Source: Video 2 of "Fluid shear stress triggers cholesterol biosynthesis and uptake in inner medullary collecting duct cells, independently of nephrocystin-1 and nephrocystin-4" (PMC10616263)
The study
The authors use CRISPR-Cas9 to make mouse inner medullary collecting duct (mIMCD3) cells with reduced Nphp1 (KD_N1) or Nphp4 (KD_N4), expose them and control cells to laminar flow in microfluidic chambers, and test how they sense and respond to shear stress.

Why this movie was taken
It belongs to the live calcium imaging at flow onset. Cells transiently express the calcium sensor R-GECO, shown in pseudo-colour: dark blue is low, green intermediate, white high calcium. Expression varies between cells, so absolute brightness is not compared from cell to cell. Single panel, 40x objective, no scale bar. A shear of 1 dyn/cm2 is applied about 60 s into recording; later frames are labelled "+ Shear". The printed clock runs from 0 to 135 s over 453 frames (about 0.3 s each). The cell line is not labelled; from file order it is probably KD_N1, but this is unsure.

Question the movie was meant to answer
Does R-GECO signal change in these cells when flow starts, and if so, when and in which cells?

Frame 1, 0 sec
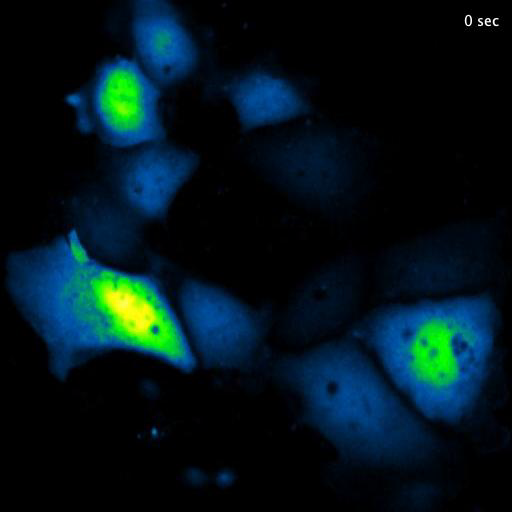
These are mouse inner medullary collecting duct cells, the epithelium that lines the kidney's last tubule segment and normally feels urine flowing over its apical face. In other work on renal epithelia, shear opens mechanosensitive calcium channels and triggers ATP release, which acts on purinergic receptors to empty ER stores through IP3; pumps then return cytosolic calcium to rest. Whether the primary cilium starts this response is disputed. Nephrocystins 1 and 4 sit at the ciliary transition zone and at cell junctions, so reducing one (probably Nphp1 here) tests whether they shape flow sensing.

The cells are now in still medium, about a minute before shear, and this frame supplies each cell's baseline. About a dozen carry visible R-GECO, at very different levels; the dark areas between them probably hold untransfected neighbours that cannot report. Sensor fills cytoplasm and nucleus and is excluded from small round vacuoles or organelles. In the brightest cells the signal peaks over the central, probably nuclear region, where the cell is thickest and the sensor may concentrate. That pattern, like the differences between cells, may reflect sensor amount rather than calcium, so one frame cannot show which cells are active; only change within a cell will.

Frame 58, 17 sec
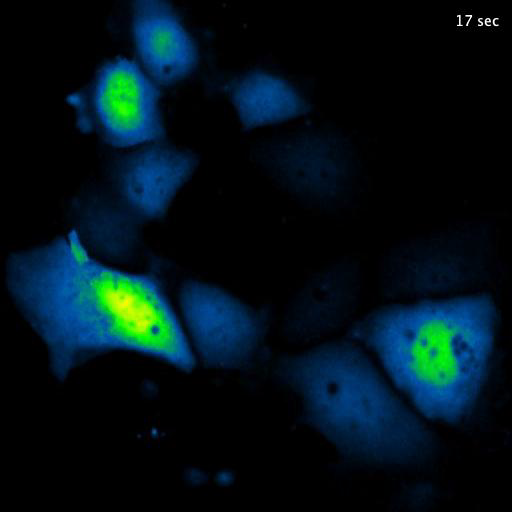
Most cells hold calcium steady in still medium, but the uppermost cell is firing a spontaneous transient. Its R-GECO signal starts to climb at about 12 s and by 17 s stands roughly 15-20% above the trend of the other cells, in cytoplasm and centre alike and stopping at its own border. A rise over about 5 s without any flow is the pace of slow store release, probably through IP3 receptors, though calcium entry would look the same. Its rounded neighbour does not follow, so no wave spreads. The cell beside the brightest, elongated one also ripples by about 5%, near 4 and 16 s.

The other cells fade together by about 10%, and so do the small separate fragments, which probably cannot regulate calcium. That makes R-GECO bleaching a likelier cause than falling calcium. The bright centres of the other cells keep their shape and place, so they mainly reflect sensor amount and cell thickness. A flow response must now stand out against fading and against occasional spontaneous release.

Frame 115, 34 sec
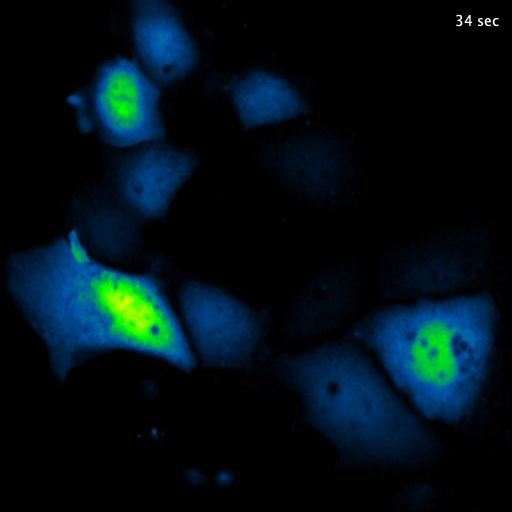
The uppermost cell clears its calcium: its R-GECO signal falls back from the 17 s peak to the shared trend by about 29 s. A recovery over roughly 12 s, in that cell alone, fits SERCA and the plasma-membrane pump emptying the cytosol after a single release. Bleaching cannot explain it, because it would not have been preceded by a rise or have spared the neighbours.

A second, separate cell is now waking. The faint cell beside the triangular one begins to brighten at about 30 s and is still climbing at 34 s, and the cell next to the elongated one makes another small ripple of about 5% near 33 s. These cells lie far from the uppermost cell and follow it by many seconds, so they are more likely independent spontaneous events than a wave. The remaining cells and the separate fragments keep fading at the same rate, which still fits R-GECO bleaching.

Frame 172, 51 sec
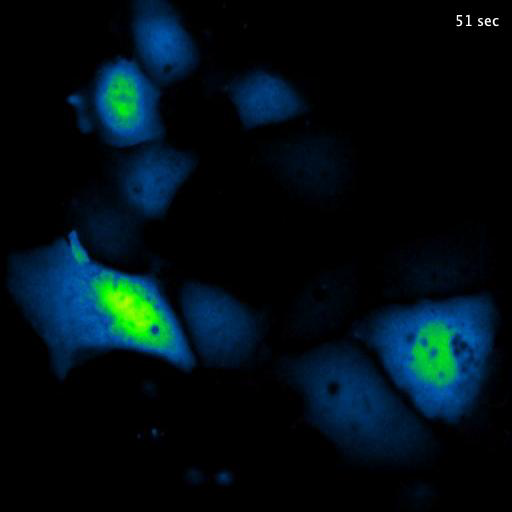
The faint cell beside the triangular one completes a spontaneous calcium transient in still medium. Its R-GECO signal peaks at about 36-37 s, roughly 15% above trend, and is back near trend by about 45 s, so release and pumping run their course within about 15 s. The bordering triangular cell then shows a slower, much weaker rise of a few percent near 46 s. Whether the first cell triggered it cannot be told, but the delay of nearly 10 s and the lack of response in other neighbours argue against a true wave. All other cells fade smoothly, as the fragments do, in line with bleaching.

The vacuoles and borders hold their positions and sharpness, so neither movement nor focus imitates these rises. In other work R-GECO1 binds calcium with a dissociation constant of about 0.5-1 µM, depending on magnesium [PMC7794825], well above typical resting calcium. The sensor is therefore probably mostly unbound: it can report modest rises like these, but events confined to a cilium could go unseen.

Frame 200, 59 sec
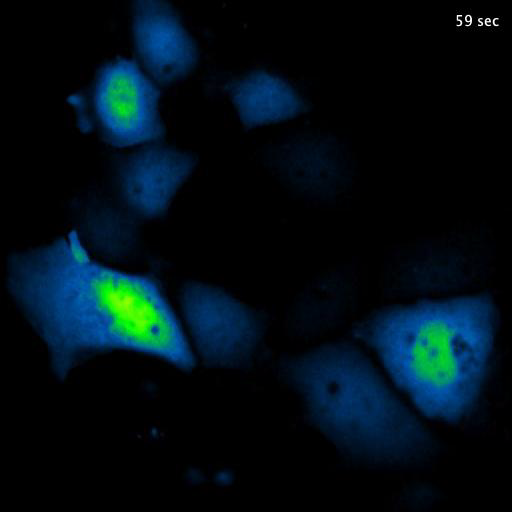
The cells are quiet as the still period ends: between 51 and 59 s no R-GECO-positive cell fires a transient, no wave starts, and the "+ Shear" label has not yet appeared. Over the still minute only two cells made clear transients, about 20 s apart, with small ripples in two others. A single rise after flow could therefore still be spontaneous, but rises in several cells within seconds would not fit this resting rate. The core of the elongated cell fades slightly further, in line with bleaching, which has taken about a quarter of the signal from cells and fragments alike.

The triangular cell supports the nuclear reading of the bright centres. Its strong signal has a sharp, indented outline, as a nucleus would, and the round gaps inside it are probably nucleoli. The cluster of dark spots in the indentation is probably a group of juxtanuclear vesicles, such as late endosomes or lysosomes. A steady nuclear-to-cytoplasmic difference like this more likely reflects sensor distribution than ongoing calcium release.

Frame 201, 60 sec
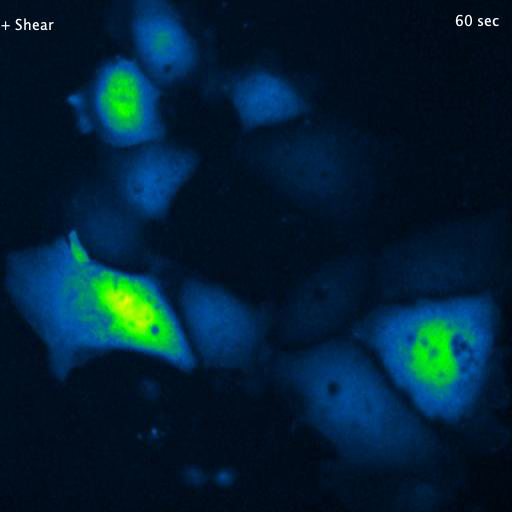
The cells have just come under shear, and every R-GECO-positive cell reads higher from one frame to the next. This is not a calcium response. Bright cells, faint cells and separate fragments all gain nearly the same absolute amount, and the dark areas lift too. A real rise in calcium would add more signal where there is more sensor; an equal gain everywhere means light was added across the field, perhaps with the pump start or a change in the chamber's illumination. The lift explains why the uppermost cell regains its bright centre and why very low expressers beside the triangular cell become easier to see. Vacuoles stay as sharp as before, so focus is not the cause.

Beneath this offset no cell outstrips the others and no wave spreads from a starting cell. In other work, flow-evoked calcium signals develop over seconds to minutes [PMC4448211], so channel entry or store release may still be building. Cells brightening one by one while fragments do not would show calcium entering their cytosol.

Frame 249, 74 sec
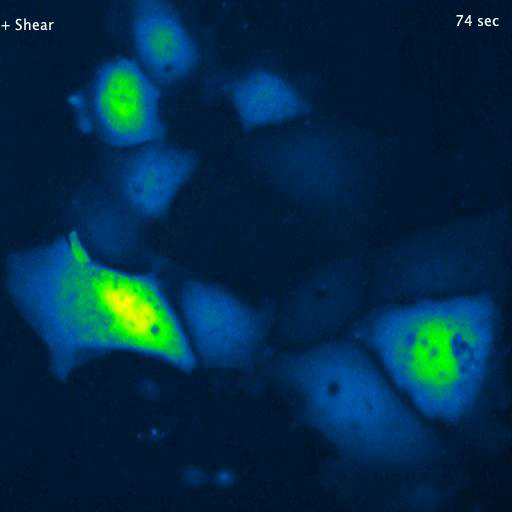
Several cells now respond: within 7-14 s of flow onset at least five raise their cytosolic calcium one after another, each within its own border. The cell bordering the triangular one peaks first, at about 67 s (R-GECO up about 10%). The small polygonal cell follows at about 69-70 s (up about 15%), the very faint cell between the triangular and elongated cells at about 70-71 s (about 10%) and the uppermost cell at about 71 s (about 7%). The cell beside the elongated one is at its peak at 74 s (about 11%), and the upper-right cell rises weakly near 72 s. Most of the earlier rises fall back within a few seconds, as release followed by pumping would.

The still minute produced only two clear transients, so this cluster is probably a flow response, through mechanosensitive entry or ATP-driven store release. The staggered order could reflect ATP diffusing between cells or differing thresholds; silent cells between responders argue against a simple wave. Underneath, sensor-free areas keep brightening, so the slow general lift is mostly added light rather than calcium. It cannot explain rises that begin, peak and recover in single cells.

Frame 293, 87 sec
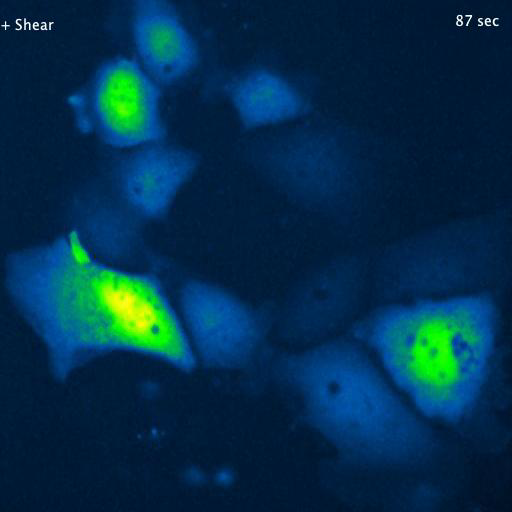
The cells keep signalling about 15-27 s into shear. The cell bordering the triangular one makes a second, smaller rise at about 75 s; the cell beside the elongated one falls back by about 78 s and climbs again to about 87 s. The uppermost cell and the very faint cell near the triangular one repeat at about 80-83 s. Second rises after 8-13 s suggest that stores or entry can be re-engaged under continuing flow, as in calcium oscillation.

The clearest event is local. The thin process at the elongated cell's edge brightens to its tip by about 25%, peaking near 83 s with its outline unchanged, and is already dimming by 87 s, while the cell body gains only about 4%. A small volume with much membrane could load with calcium this way, though a change in its height cannot be excluded; it is probably a thick fold or protrusion, not a cilium. Beneath these events a gentle swell in the rounded and triangular cells is only slightly larger than one in the separate fragments, so it is weaker evidence of calcium. No wave crosses the whole group.

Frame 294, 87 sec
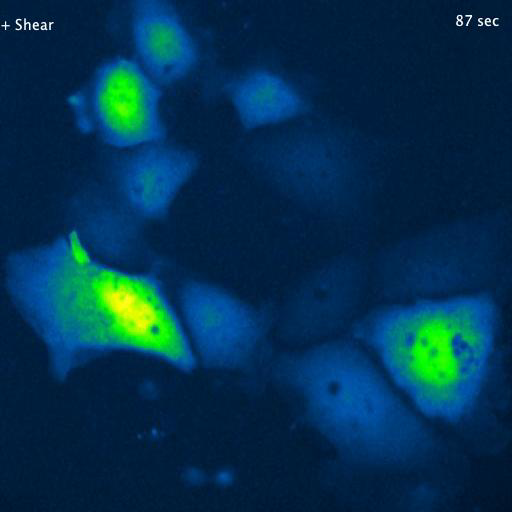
The cells start no new calcium event in this interval of about 0.3 s. R-GECO readings step up almost everywhere by a similar small amount, in the elongated cell's body, the rounded cell, the small polygonal cell, the fragments and the sensor-free areas alike. As at flow onset, an equal gain in places with and without sensor means added light, not calcium entering cells.

The process on the elongated cell is the exception: it does not share the lift and continues its recovery from the local peak, as expected if calcium is being cleared from it or if it is settling. The vacuoles show no change in contrast beyond their usual frame-to-frame variation, so the cells have probably not moved relative to the focal plane. The transients seen in single cells over the preceding seconds are unaffected by this reading, because they did not appear in the fragments or dark areas.

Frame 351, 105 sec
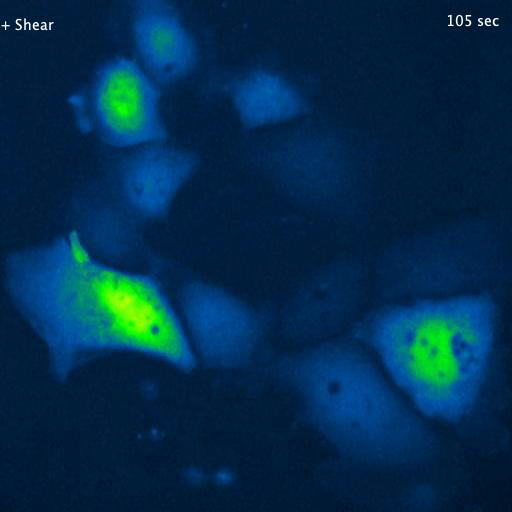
The cells come back down from the first phase of their flow response. The elongated cell's process has returned to the level of the rest by about 95 s, and the second rise in its neighbour has recovered. The rounded and triangular cells top out in a broad, weak rise at about 88-94 s and then decline. No cell starts a clear new transient and no wave spreads.

After that, cellular R-GECO signal falls together by about 15% by 105 s, while the sensor-free areas barely change, so loss of added light cannot explain it. Bleaching contributes, but the isolated fragments lose only about 8% over the same time and the cells now fade faster than they did in still medium. The extra loss probably reflects SERCA and the plasma-membrane pump clearing a weak, shared calcium rise. This is cautious evidence: the small bodies beside the rounded cell, which may be blebs still joined to it, fall as far as the cells do, and optical changes near the cells could contribute. The fall argues against a sustained calcium plateau at this shear.

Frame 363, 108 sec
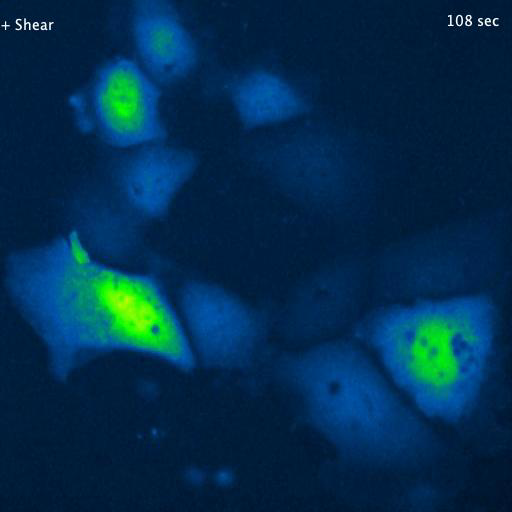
The cells are near rest about 48 s into shear: over these three seconds no R-GECO-positive cell makes a clear transient and no wave leaves any of them. The steep shared decline of the last note has eased to a slow one in the elongated cell's core and the triangular and rounded cells, about the rate of bleaching.

A few cells may be stirring again. The cell beside the elongated one and the cell bordering the triangular one edge up by about 3% after allowing for the dark areas, and the very faint cell between them shows a weak rise near 107 s. These are close to the noise, but they arise in cells that responded after flow onset, so small repeat releases are possible. Vacuoles, nucleoli and juxtanuclear vesicles hold their place and contrast, with no sign that flow is displacing or deforming the cells. Events confined to cilia would not show.

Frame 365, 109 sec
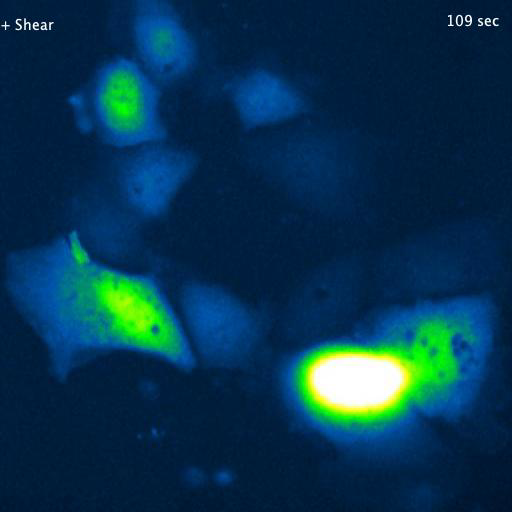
The attached cells start no new calcium event in these two or three frames, about 49 s into shear; the intense signal is probably a detached cell or cell fragment carried past by the flow. It lies against the elongated cell, then about 0.3 s later over the cell bordering the triangular one, roughly half the field away, leaving the first site dark. A calcium wave usually takes seconds to cross cells and lights them within their own borders; this body ignores borders and covers cell-free space. Its stretched, blurred outline fits fast motion above the focal plane. It may be a rounded, sensor-filled dying cell with high calcium, but autofluorescence is possible.

The elongated cell returns to its previous pattern once the body passes, and the brighter near side of the triangular cell is probably overlapping glare, not calcium entry. The passage directly shows that medium is moving over these cells, so the rises seen since the label appeared occurred in a chamber that is really being perfused.

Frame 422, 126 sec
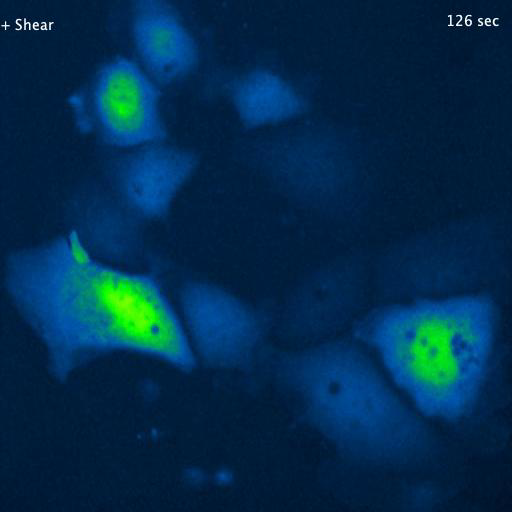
The cells show only weak, scattered calcium changes after the drifting body has passed. The cell beneath its path reappears intact at once, with its vacuole in place. Its R-GECO signal stays a few percent above trend until about 114 s and then sinks; similarly small rises occur near 109-113 s in the cell beside the elongated one and the faint cell next to the triangular one. The elongated cell's neighbour was already edging up before the body arrived, so debris contact need not be the trigger. A second, much dimmer body sweeps along nearly the same path at about 111 s, again without a large response or visible damage.

The triangular cell is the clearest responder. From about 122 s its nuclear region and surrounding cytoplasm brighten together, to about 5% above the fading trend near 126 s, while the cells around it keep falling. A gain filling one whole cell while its nucleoli and the other cells' vacuoles keep their contrast is probably a weak calcium rise rather than a focus change. It comes some 17 s after the body passed, too late to be a direct effect of contact.

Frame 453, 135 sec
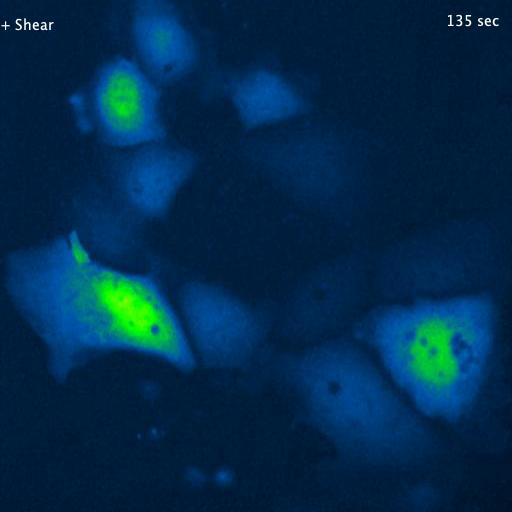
The cells end the recording, about 75 s into shear, without another clear transient. The triangular cell falls back by about 8% between 126 and 135 s, faster than its fading neighbours, so its rise was brief, as a small release cleared by pumping would be. The uppermost, rounded and elongated cells fade slowly, in line with bleaching, and no wave crosses the group.

Over the whole movie the flow response is modest and cell by cell. At least five cells peaked between 67 and 74 s, against two clear spontaneous transients in the still minute, and the elongated cell's process followed at about 83 s. The abrupt lift at 60 s was added light, not calcium. The amplitudes, about 7-15% in whole cells, suggest partial release or entry rather than emptying of stores, though R-GECO alone cannot give concentrations. If these are KD_N1 cells, reduced Nphp1 has not abolished the response; whether it weakens it needs matched controls, and ATP or ionophore would show how much the sensor and stores could have delivered.

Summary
Collecting duct cells keep resting cytosolic calcium low by balancing leak against pumping. In other renal epithelia, flow upsets that balance through mechanosensitive entry, ATP release and emptying of ER stores [PMC3151261]. Here, in still medium, R-GECO bleaches by about a quarter in cells and fragments alike, and two cells fire spontaneous transients of about 15-20%: the uppermost at 17 s and the faint cell beside the triangular one at about 36 s. When shear starts at about 60 s, all cells, fragments and dark areas lift together by added light, which is not calcium. Then cells respond singly: the cell bordering the triangular one at about 67 s, the small polygonal cell at 69-70 s, a very faint cell and the uppermost cell at about 71 s, and the elongated cell's neighbour at 74 s, each by about 7-15% and mostly recovering within seconds. Some repeat by 87 s, and the elongated cell's process gains about 25% near 83 s. Cellular signal then falls until about 105 s faster than that of the isolated fragments, so a weak shared rise may be decaying on top of bleaching. Drifting bodies pass at about 109 and 111 s without a large response; the triangular cell makes a weak rise near 126 s. Attached cells keep their shape and position throughout.

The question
Yes, modestly. The jump within a second of 60 s is an artefact for calcium, because dark areas share it and cells gain equal amounts whatever their expression. A real change follows 7-14 s after flow onset, in at least five of about a dozen visible cells, as small, staggered transients confined to single cells. Two spontaneous transients in the preceding minute mean some of these could be chance, but five within about 7 s probably are not. No large synchronous response and no wave across the group is seen within 75 s at 1 dyn/cm2. The study's other two movies also show a field-wide jump near flow onset with later cellular rises, much larger and shared in one. Without confirmed line identities, this comparison cannot show what Nphp1 does.

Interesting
First, the cells respond in sequence rather than together. Diffusing ATP could stagger them, or each could have its own threshold. Confidence is moderate that the cluster follows flow, low for the cause. Repeating flow onset with apyrase or a P2Y2 blocker, and in calcium-free medium, would separate these.

Second, the elongated cell's process gains about 25% near 83 s while the cell body gains about 4%. This could be local calcium entry into a flow-exposed protrusion, or a change in its height. Confidence is high for the local signal, low for its cause. A ratiometric sensor or a co-expressed inert marker would decide.

Third, cells fade by about 15% from 87 to 105 s, against about 8% in isolated fragments. That may be pumps clearing a weak shared calcium rise, or optics affecting thick cells more. Confidence is low. A calcium-insensitive marker in the same cells, with flow switched on and off, would test it.

